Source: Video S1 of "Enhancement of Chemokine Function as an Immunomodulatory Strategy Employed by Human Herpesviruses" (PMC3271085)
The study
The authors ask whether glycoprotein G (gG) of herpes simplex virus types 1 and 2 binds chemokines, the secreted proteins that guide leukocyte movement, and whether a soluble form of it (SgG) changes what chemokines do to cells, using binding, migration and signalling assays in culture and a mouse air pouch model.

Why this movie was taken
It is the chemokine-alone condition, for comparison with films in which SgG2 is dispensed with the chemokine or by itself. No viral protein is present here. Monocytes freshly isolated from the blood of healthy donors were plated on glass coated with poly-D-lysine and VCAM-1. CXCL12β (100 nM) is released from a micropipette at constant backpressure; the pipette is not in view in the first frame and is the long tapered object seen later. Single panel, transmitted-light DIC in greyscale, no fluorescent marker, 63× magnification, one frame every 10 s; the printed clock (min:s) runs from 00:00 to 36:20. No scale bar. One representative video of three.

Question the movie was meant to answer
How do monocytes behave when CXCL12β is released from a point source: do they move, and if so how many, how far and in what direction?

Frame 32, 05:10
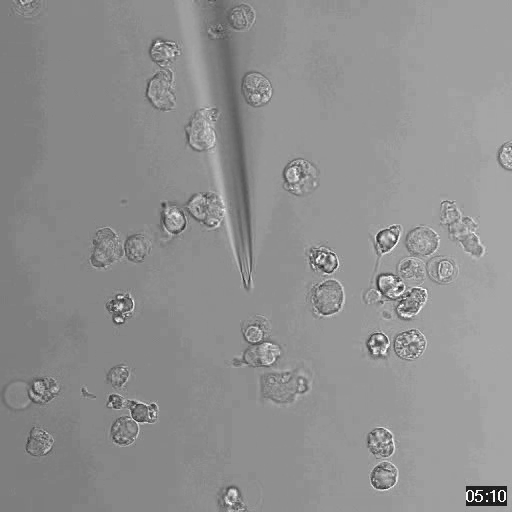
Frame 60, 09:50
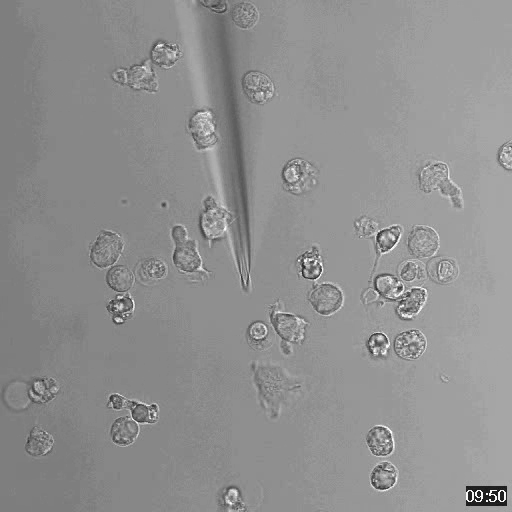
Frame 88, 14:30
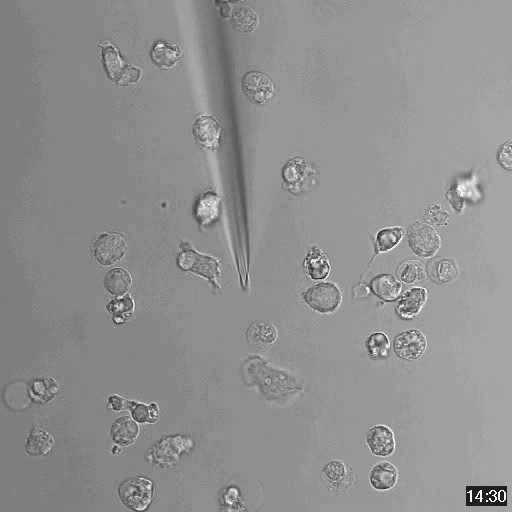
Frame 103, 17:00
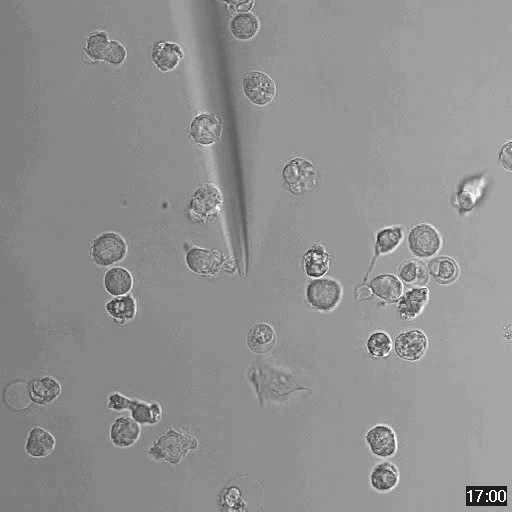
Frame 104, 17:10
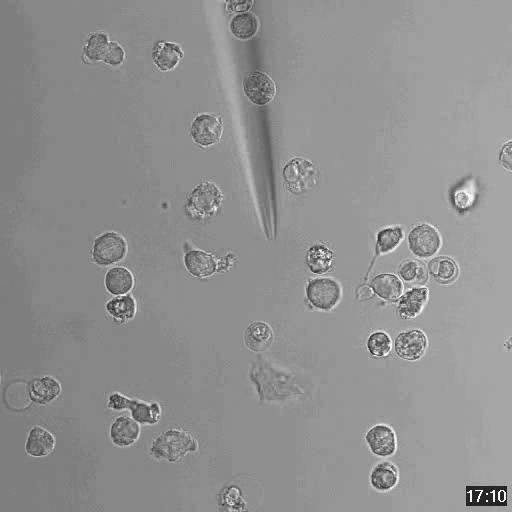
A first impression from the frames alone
A monocyte crawls steadily away from the CXCL12β source and against the drift, then stalls around the time the source moves. This is one of the most persistent tracks in the film, and the notes barely use it. From about 04:00 to 16:30 the cell moves up and left by roughly two to two and a half cell diameters. It changes shape and extends arms throughout, while loose cells drift the opposite way. Its path points broadly away from the tip. It then stays nearly in place from about 16:30 to 21:40, a window that includes the source moves at 17:10 and 18:00. Movement away from high CXCL12 (chemorepulsion, or fugetaxis) has been reported for T cells. Upstream crawling in weak flow and basal random motility are other explanations. If it recurs, 'cells approach' is not the whole response, and scoring only approaching cells would hide it.

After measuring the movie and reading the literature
One wandering monocyte moves away from the chemokine
One crawling white blood cell really did move about two cell widths away from the chemokine pipette and against the drift, but a cell in the film with no chemokine moved just as far outward in the same time, so ordinary wandering explains it best.

The observation holds for one cell. A ruffled monocyte left of and behind the pipette is one cell throughout. From 04:00 to 16:30 it moves 77 px, roughly two cell widths, along a fairly straight path, and its distance from the tip rises from 235 to 306 px. Stage drift is about a pixel. A loose cell crossing the same corner drifts almost exactly the other way, so the cell is crawling, not being carried.

The cause could not be tested: there is no buffer pipette, receptor block, flow-free film or replicate. What can be tested goes against repulsion.

First, the count. Of 10 seeded adherent cells in this film over the same 12.5 min (three with unreliable tracks), three moved far: one away, one toward, one sideways. Second, the film without chemokine. In Video S3, over the same frames, 1 of 14 seeded cells crawled 88 px, raising its distance from the tip from 137 to 209 px, and close frames show one continuous crawling cell. That gain of 72 px equals the target's. Two more S3 cells went outward more slowly. The control is imperfect, since that pipette holds SgG2 and the cell may have moved partly with its local flow. Third, the stall does not follow the source: outward motion ended some 40 s before the pipette moved at 17:10. That move brought the tip closer, from about 306 to 250 px, and the cell did not withdraw.

For repulsion or upstream crawling stand the steadiness of the track (11 of 12 one-minute steps outward) and its heading against the drift. From this position "away" and "upstream" are almost the same direction, so one track cannot tell them apart. Upstream crawling fits the substrate poorly: T cells go downstream on VCAM-1 alone, and a review notes no demonstration for monocytes.

The paper describes only approach, and its Figure 6B does not plot this cell. Yet Figure 6D gives a forward migration index near zero for CXCL12 alone, so weak directionality is already on the page. I found no open paper on monocyte repulsion by CXCL12; the T-cell precedent is from memory.

I conclude: persistent random crawling (about 80%), with upstream crawling (8%) and repulsion (4%) not excluded. The first reader's modest point survives: tracks chosen near the pipette leave this one out.

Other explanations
1. CXCL12 chemorepulsion (fugetaxis), about 4%. For: near-radial, steady. Against: 1 of 10 cells; same-sized outward run without CXCL12 (1 of 14); target far from the source while nearer cells on that side stayed or approached; no retreat when the source approached; stall began before the move. Late cells left of the tip (32:00-35:10) shifted leftwards after the pipette moved right, but most of the added distance looks like tip movement and one turned back (by eye, not tracked).
2. Upstream crawling, about 8%. For: cosine to drift about -0.92 from one loose cell. Against: T cells go downstream on VCAM-1-only surfaces; a review says monocytes had not been shown to go upstream along endothelium. Shear here unknown.
3. Leaving the granular neighbour after contact (frames about 32-54), about 5%; could only explain the second half.
4. Mechanical displacement at pipette entry, about 2%; the run began 3-4 min later.
5. Joined tracks or stage drift: about 1%, rejected.

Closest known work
PMC3271085 (opened, source): same film; FMI near zero for CXCL12 alone, this track not plotted. PMC6527389 (opened, passages): CD4 T cells with CXCL12 present crawl upstream on ICAM-1 or mixed surfaces and downstream on VCAM-1 only at 100/s shear; differs in cell type, imposed flow and direction on VCAM-1. PMC10651737 (opened, passages): review of upstream amoeboid migration; no work to date showing monocytes doing so along endothelium. PMC4732661 and PMC7576882 (search openings only, not opened): dose-dependent chemotaxis or fugetaxis of T-ALL blasts to S1P, and of dendritic cells to granulysin; other ligands and cells. CXCL12 fugetaxis of T cells is a lead from memory; the searches showed no open paper testing it and none on monocyte repulsion by CXCL12. What is left as new: nothing established, only one unplotted track.

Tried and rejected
Automatic linking of all cells breaks at contacts and near the pipette, so population angles were not trusted. Some S3 seeds failed (b, e, f, i) and were dropped or re-seeded. In a check the S3 cell k (+77 px) was excluded as a crawler: it is round, detaches and is lost (35 missed frames). S3 cell g (27 misses) is also unreliable. My first draft said S3 outward runs were slower than the target; the fixed-window count in a check found one as fast, so that is corrected. Micrometre scale was not calibrated. S2's clock advances 5 s per frame although its caption says 10 s, so its speeds were not compared.

